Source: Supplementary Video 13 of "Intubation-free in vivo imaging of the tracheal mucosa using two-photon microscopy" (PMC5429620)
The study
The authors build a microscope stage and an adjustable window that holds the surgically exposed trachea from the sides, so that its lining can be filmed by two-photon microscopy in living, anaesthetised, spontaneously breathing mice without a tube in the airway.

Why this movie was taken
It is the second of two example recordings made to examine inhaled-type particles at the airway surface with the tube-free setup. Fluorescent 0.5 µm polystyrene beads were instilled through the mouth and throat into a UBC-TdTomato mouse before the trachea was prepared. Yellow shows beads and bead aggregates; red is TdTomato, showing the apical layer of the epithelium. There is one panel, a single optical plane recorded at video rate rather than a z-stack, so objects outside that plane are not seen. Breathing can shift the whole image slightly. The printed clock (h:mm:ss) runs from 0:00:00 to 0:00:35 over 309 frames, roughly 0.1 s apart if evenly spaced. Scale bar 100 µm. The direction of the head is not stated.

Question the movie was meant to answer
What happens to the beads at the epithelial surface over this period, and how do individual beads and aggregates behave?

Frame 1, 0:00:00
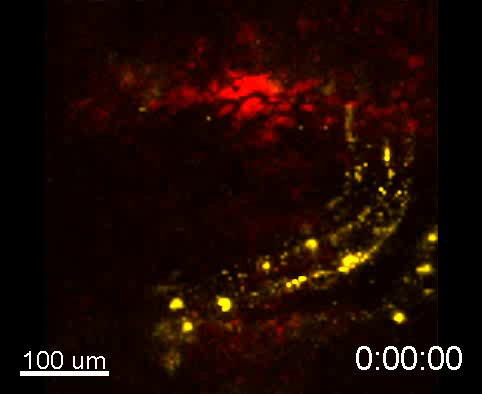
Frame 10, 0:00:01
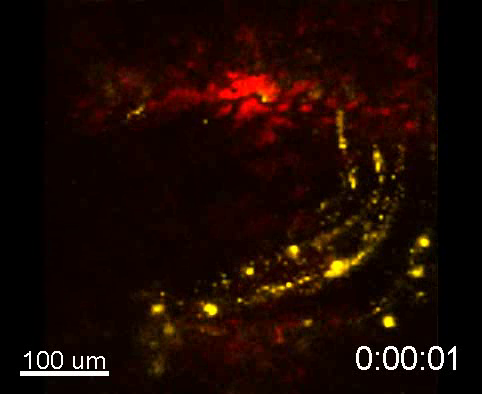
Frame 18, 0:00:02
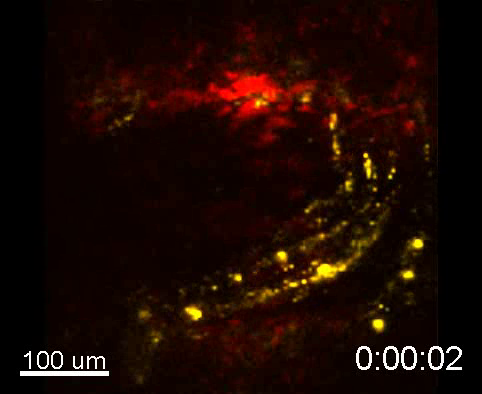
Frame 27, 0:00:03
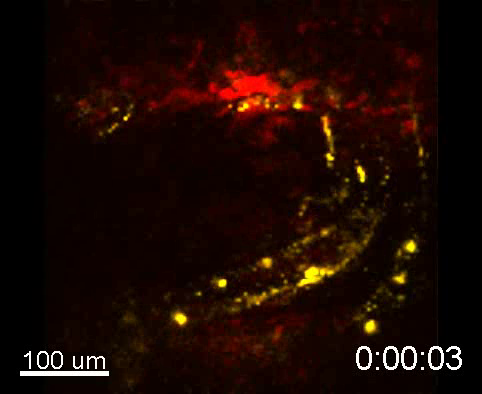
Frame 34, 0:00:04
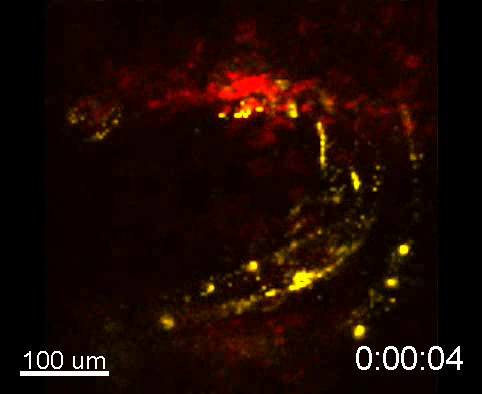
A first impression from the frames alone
The arcs bow upstream, opposite to the shape the recorded flow makes, and are being unbent. Seen: at the start the bead arcs bulge upstream, with both ends leading. Over the movie the outer arc swings upright and then leans with its far end ahead. Inference: with mid-field faster than the epithelial side, a straight strand should bow downstream, so the measured shear is erasing this curvature and cannot have created it. The strands may carry a memory of a different upstream flow, of an obstacle or tether they were pulled around, or of how they were extruded. The alternative is that a curved wall cutting a flat plane shows only an arc of a broader sheet. The notes say the arc does not trace the flow, but not that its sign is opposite to the shear.

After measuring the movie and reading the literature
Bead arcs enter view bent, then mostly tilt
Curved strings of beads gliding along one living mouse's windpipe were mostly bent before they could be tracked; the measured flow first bends them slightly more, later straightens them partly and mainly tilts them, and one flat slice cannot show what bent them.

Beads in this mouse trachea travel as a raft crossed by nested curved strings. The first reader said the strings bow against the flow, that the flow is unbending them, and that the shape must be older than the view.

The measurement against this comes first. The flow does not unbend the arcs throughout. Carried through the measured field, the outer arc becomes slightly more bowed until about frame 100 (98% of bootstraps at frame 80, 93% at frame 100) and only later less, ending at 0.13 from 0.18. The traced arc also rises, to 0.27, before falling to 0.12. Run backward, the field accounts for about a quarter of the frame-50 bow.

The bow itself is real: 9 of 9 outer-arc traces and 12 of 12 hand-seeded traces of about three inner strings bulge upstream. But the ends are unequal. The lower limb leads by 22-160 px and the upper by 1-17 px. A leading lower limb is what the one-sided gradient would favour: vx is -0.96 px/frame beside the upper wall, about -1.75 in the lower field, and stays high at the lower wall. The mid-field maximum is weak, -0.072±0.018 in the flow frame, although the tracker recovers imposed profiles of either sign.

The arc is travelling material. Passive advection predicts its shape within 2.8-5.8 px, whereas rigid translation, equal at frame 80, errs by up to 21.5 px; leaving out the arc's own beads gives 2.8-7.2 px. Straight lines put through the field do not gain a clear upstream bow, so the flow in view did not start the bend. That part of the interpretation stands, for one movie. The late apparent straightening is largely rotation, with the upper arc turning from leaning back to leaning ahead, plus loss of its ends from the plane.

Cause is untested. The plane cuts a curved wall twice, so a leaning sheet carried through the plane could look the same, and the tissue upstream is too sparsely sampled. No track of 285 moves upstream, so recoil is not seen. It did not repeat in Video 12, the one comparable movie, though that gave few tracks. Video 11 has a bent bead string without transport, direction unknown.

The paper's text on beads, all three figures and the supplement text report rafts and mean speeds, not shape. Strands with trailing parts, attributed to transient tethering, are described for pigs. This is at most a mouse example of that kind.

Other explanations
(1) Flat section through a leaning, moving sheet with layers farther from the wall lagging. For: red wall cut as two bands with dark lumen between; curved wall in stack views and in the setup drawing (Fig. 1d); beads move in and out of focus (paper). Against: mid-field beads in the plane are not slower. A lab-fixed optical arc is excluded, since the arc travels with its beads; a moving sheet is not excluded. About 0.25; decisive test (volume recording) cannot be run.

(2) Flow makes the bow. Within view: it adds about a quarter (0.13 to 0.17) but does not bow straight lines upstream. Outside view: untested. An upstream mid-field minimum is not shown: quadratic term -0.185±0.131 at x 350-425, n=28; -0.001±0.065 at x 330-425, n=54. About 0.15 as the main cause; if it acts out of view it is also one way to inherit a shape.

(3) Elastic recoil or a live tether. 0 of 285 tracks move upstream; the slowest is 0.58 px/frame. Passive advection explains most of the shape; elasticity is not excluded. About 0.05.

(4) Drift, breathing or repeated frames: jitter at most about 2 px, no repeats, against a bow of roughly 35-50 px. Below 0.03.

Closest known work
Nearest: PMC10661087 (opened). Pig observations and simulation: mucus strands lying across the flow take zig-zag shapes with trailing and leading parts through transient sticking to goblet-cell threads. Same in kind: a strand across the flow with a trailing part. Different: bundles from pig glands and a uniform model flow. What is left as new: a measured velocity map around bent bead strings in one living mouse, showing that most of the bend is not made in view.

PMC5596833 (opened): piglet MUC5B bundles move at variable speed along their length and are suggested to be anchored at several sites. Offers a possible cause; no arc-versus-shear test seen in passages read.

PMC8620232 (opened): mucus threads collect fluorescent beads on pig trachea. Same labelling; no curvature test seen in passages read.

PMC9060506 (abstract only): elastic strands and recoil in CF pigs; no upstream motion here.

PMC8959816 (abstract only): mouse tracheal clearance rate.

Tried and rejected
Nearest-neighbour linking gave 138 short tracks and noisy bands, so template tracking was used. Grid correlation hit its search limit and picked up static texture; not relied on. The refuting upstream mid-field minimum was sought and is undecided. Video 12 gave too few tracks for a profile. A correlation check of Video 11 immobility was spoiled by slow vertical drift (up to 5.9 px) and a correlation falling to 0.23; the chevron is seen by eye to persist. One script failed on an indexing error. The claim that the flow opposes the bow throughout was dropped after checks.

